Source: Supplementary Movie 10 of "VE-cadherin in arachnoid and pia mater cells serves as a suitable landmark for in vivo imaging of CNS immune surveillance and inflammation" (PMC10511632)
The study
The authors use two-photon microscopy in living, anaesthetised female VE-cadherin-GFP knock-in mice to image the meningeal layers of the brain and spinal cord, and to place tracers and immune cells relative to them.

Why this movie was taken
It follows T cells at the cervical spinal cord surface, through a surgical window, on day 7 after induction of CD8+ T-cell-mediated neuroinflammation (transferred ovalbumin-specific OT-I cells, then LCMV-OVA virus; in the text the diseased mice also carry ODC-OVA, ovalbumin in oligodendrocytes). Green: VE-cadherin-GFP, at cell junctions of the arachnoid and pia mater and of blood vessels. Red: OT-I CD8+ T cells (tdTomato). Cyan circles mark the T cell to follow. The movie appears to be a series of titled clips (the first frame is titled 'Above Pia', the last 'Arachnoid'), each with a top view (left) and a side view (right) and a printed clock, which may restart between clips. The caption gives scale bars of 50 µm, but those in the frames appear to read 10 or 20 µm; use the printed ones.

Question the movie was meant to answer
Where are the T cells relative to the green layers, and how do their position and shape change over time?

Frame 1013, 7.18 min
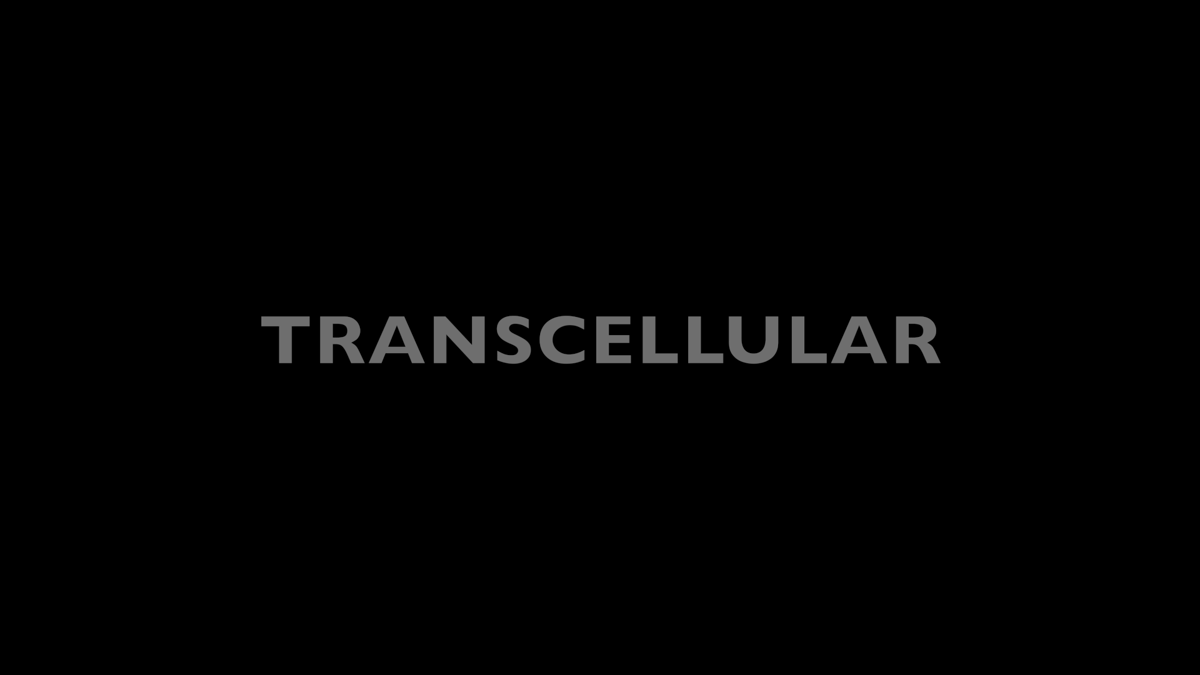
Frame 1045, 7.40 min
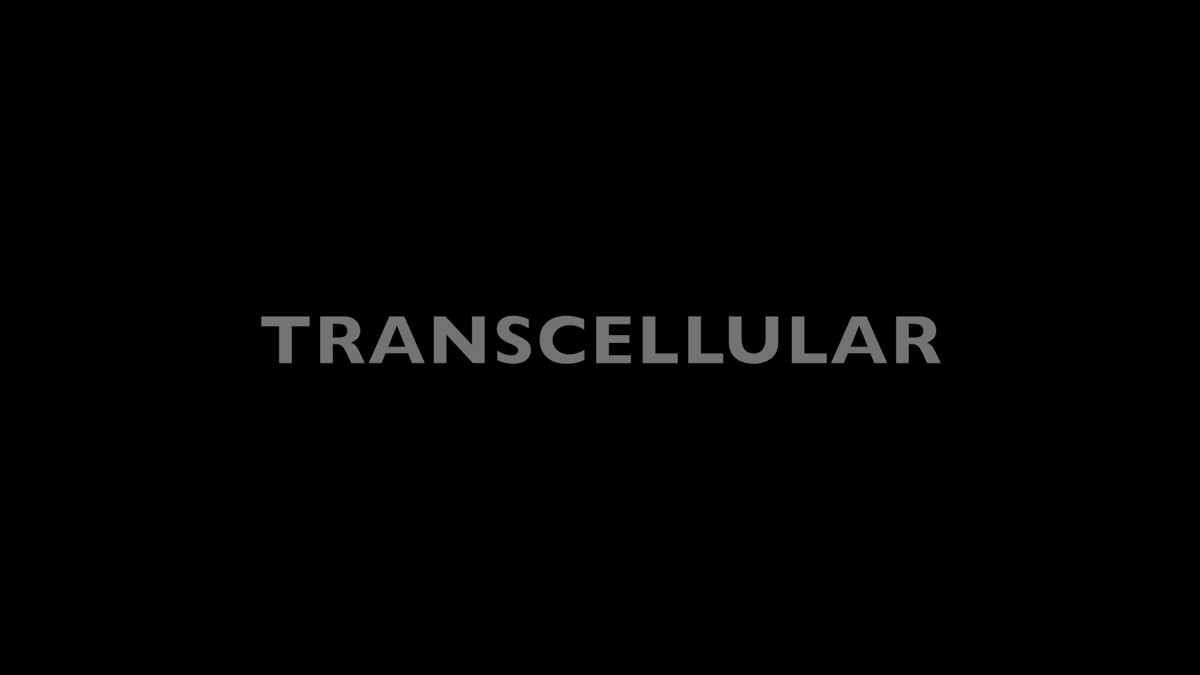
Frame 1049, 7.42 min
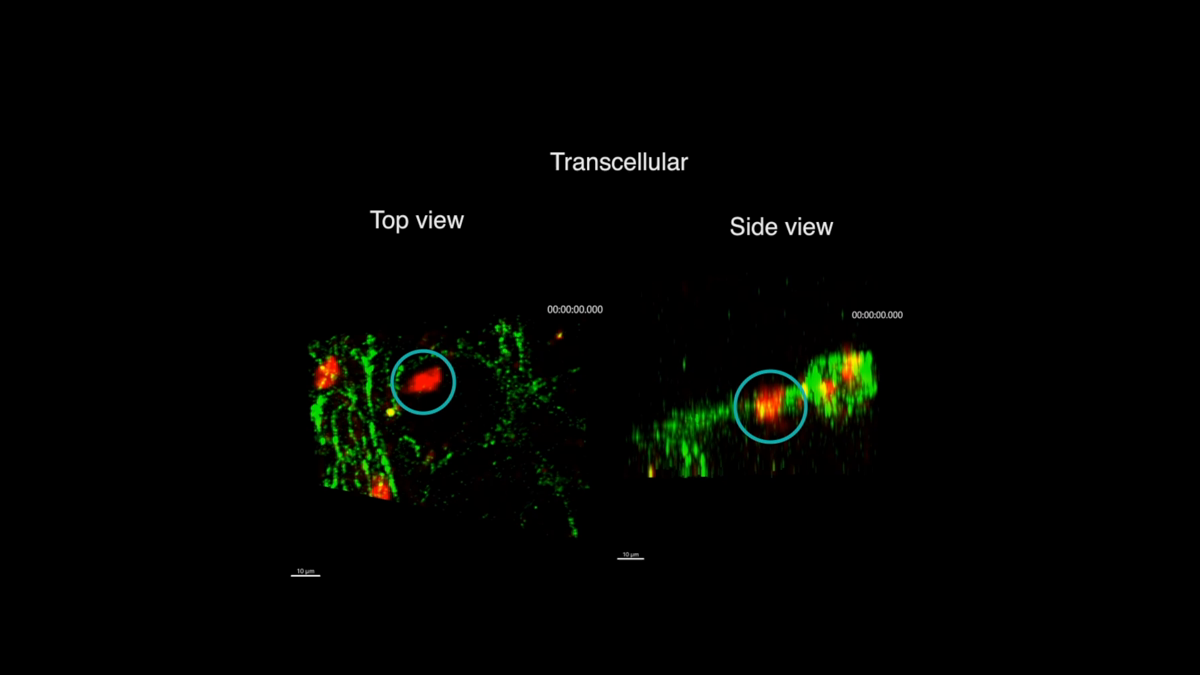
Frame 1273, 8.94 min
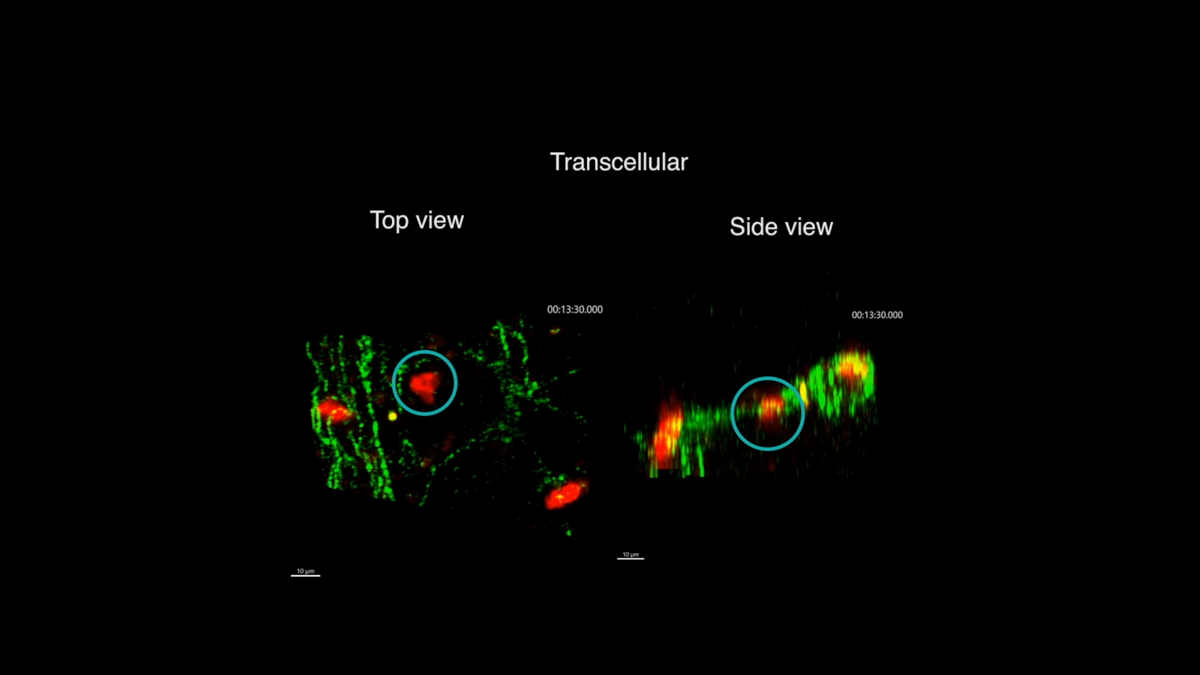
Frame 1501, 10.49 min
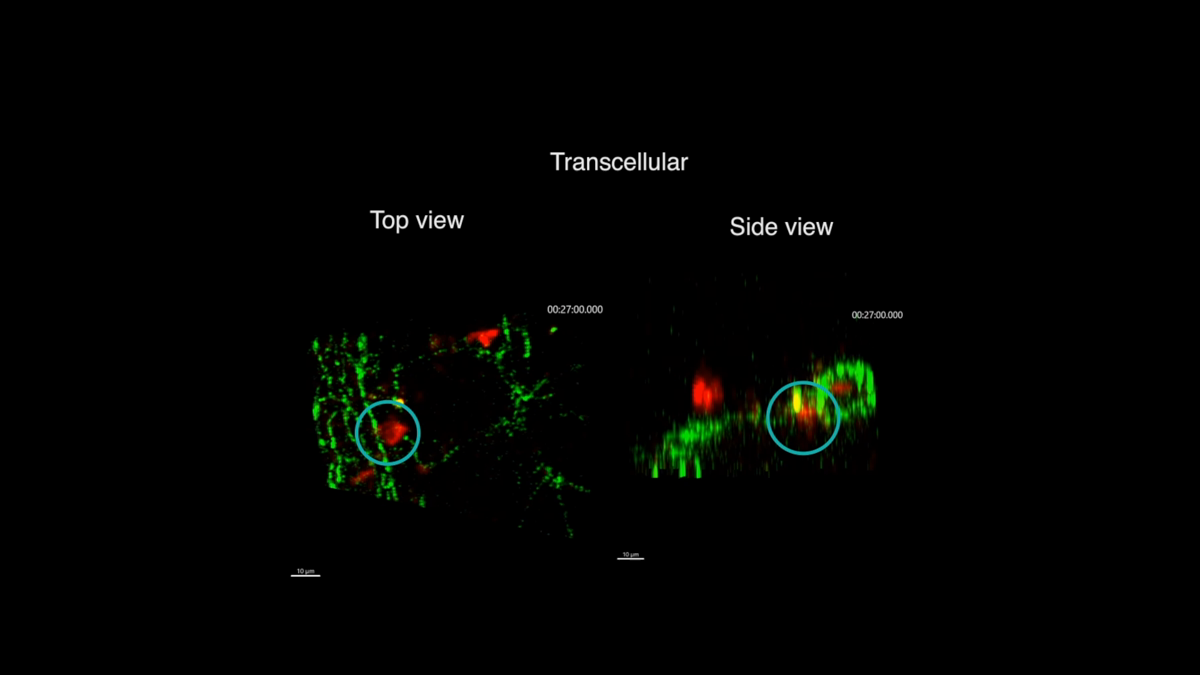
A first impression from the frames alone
An uncircled T cell may span the pia and then lie lower: a better crossing candidate than the circled one. In the frames, a bright T-cell column at 13.5–14 min extends both above and below the VE-cadherin layer and looks nearly twice as tall as other compact T cells. By 17.5 min its upper part is gone and the signal lies mostly at or beneath the layer. From above, only one T cell occupies the matching mirror position throughout, unlike the earlier column, which resolved into two cells. Inference: a single cell could have been passing toward the cord. A waist is not resolved, the volume cuts off its base, and axial blur or movement during the depth scan could stretch it. No earlier note describes this event.

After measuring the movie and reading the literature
Edge-clipped T cell's apparent pial crossing is unproven
One immune cell at the edge of the field looks like a tall column through the cord's covering and later looks lower, but half of its twelve time points are clipped or overlapped, its base is never seen, and the lowering is small and does not last once the layer's own movement is allowed for, so a crossing cannot be claimed.

In this mouse model CD8+ T cells gather at the spinal cord surface, and the question is whether any is caught crossing the pia. The first reader proposed one uncircled cell in the Transcellular clip. The test that would decide it, re-slicing the raw stack against the local pia, cannot be run on an exported movie, because the side view projects the whole field.

The cell is real and tall. It enters at the lower right of the top view at 13.0 min and maps to the far left of a mirrored, yawed side view. Its column measures 61 and 64 px at 13.0 and 13.5 min, where 27 px is 10 µm, and about 40 px by 17.5-18 min. Many other columns measure 22-47 px.

The sequence is much weaker than it looks. Of 12 time points, a second T cell maps onto or beside the column at three (14.0, 14.5, 16.5), so the statement that only one cell is there throughout is wrong. The field edge cuts the cell at three others (15.0-16.0). The base is cut at all twelve, so what lies below is never seen.

Six points are clean. There, after correcting for movement of the green layer, the share of red above the line is 0.56, 0.63, 0.59, 0.38, 0.32 and 0.57. The cell is lower at two of six and not lastingly so, although the last correction is uncertain. Against this reading, the uncorrected tops do rise once and then settle lower, and the drop at 17.5-18.0 survives correction and changes of threshold or line. A bright speck also wanders by 13 px, as much as the net fall of the cell's top from 13.0 to 18.0.

What is seen is a tall column with a small, brief lowering. The cause is untested. Blur alone cannot make the 30 µm column at 14.5 min, so real stretch or movement during the stack is likely (inference). I give a true crossing 12%, reversible stretching 14%, and a mixture dominated by clipping, overlap, blur and layer movement 68%. 'Artefact' refers to the apparent crossing, not to the cell.

The source paper already proposes that some T cells cross the pia, says 'potentially', and warns about axial resolution; its Fig. 10C shows upright cells at the pia. A later paper from the group reports CD8+ T cells crossing the glia limitans and left pial position uncertain. Nothing beyond one unproven candidate is left as new. This is one cell in one clip, and I would not offer it as a better example than the circled cell.

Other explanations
1. True single-cell crossing toward the cord, about 12% (1 candidate cell). For: spans the layer line early, lower at 17.5-18.0 in both corrected and uncorrected measures. Against: it already reaches the floor at 13.0, still straddles the line at 18.0, the corrected share returns to 0.57 at 18.5 (uncertain shift), no waist, base never imaged, gone from the crop by 19.0.
2. Reversible upright stretching or probing without crossing, about 14%. For: tall at 13.0-14.5, shorter later, corrected share recovering at 18.5; Fig. 10C shows upright cells on the pia. Against: the apparent repeated swings fall largely in clipped or overlapped frames.
3. Overlap of two cells as the sole cause, about 5%. Present at 3 of 12 points; not found at 13.0-13.5, where the column is already tall.
4. Camera tilt turning top-view drift into false depth, about 1%. The floor differs by 8-10 px over about 160 px and drift away would raise the cell (inference).

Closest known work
Nearest: PMC10511632 (opened; the source). Same mice and same proposed process, CD8+ T cells crossing the VE-cadherin-GFP pia, marked 'potentially'; Fig. 10C already shows upright cells at the pia. Differs: other cells circled, flattening described rather than a tall column. Left as new: at most one uncircled candidate, unproven.
PMC12504616 (opened by passages; same group, 2025): says the earlier study showed T cells crossing the pia; reports CD8+ T cells crossing the glia limitans (its Supplementary Movie 15); landmark is AQP4-mRuby3, and pial position stayed uncertain there because bright T cells hid the pial signal.
PMC12998060 (opened by passages; review): trans-pial migration as a route in principle.
PMC5387098 (not opened; search result): cervical spinal cord window for T cell-vessel imaging.

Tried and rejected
Looked for the same field in the wider Above and Below Pia clips: no convincing match, and the 'Above' clip jumps from 6.0 to 16.5 min on its clock. A registration script ran out of memory and was not rerun. The first speck measurement found wrong objects (replaced by 23); the top-view speck sizes in a check are unreliable because the search box cut them. Earlier argument withdrawn: I first counted the 14.5-15.5 min height swing as evidence of no descent, but it ends in side-clipped frames. Camera tilt considered and rejected. A local pial surface cannot be fitted.

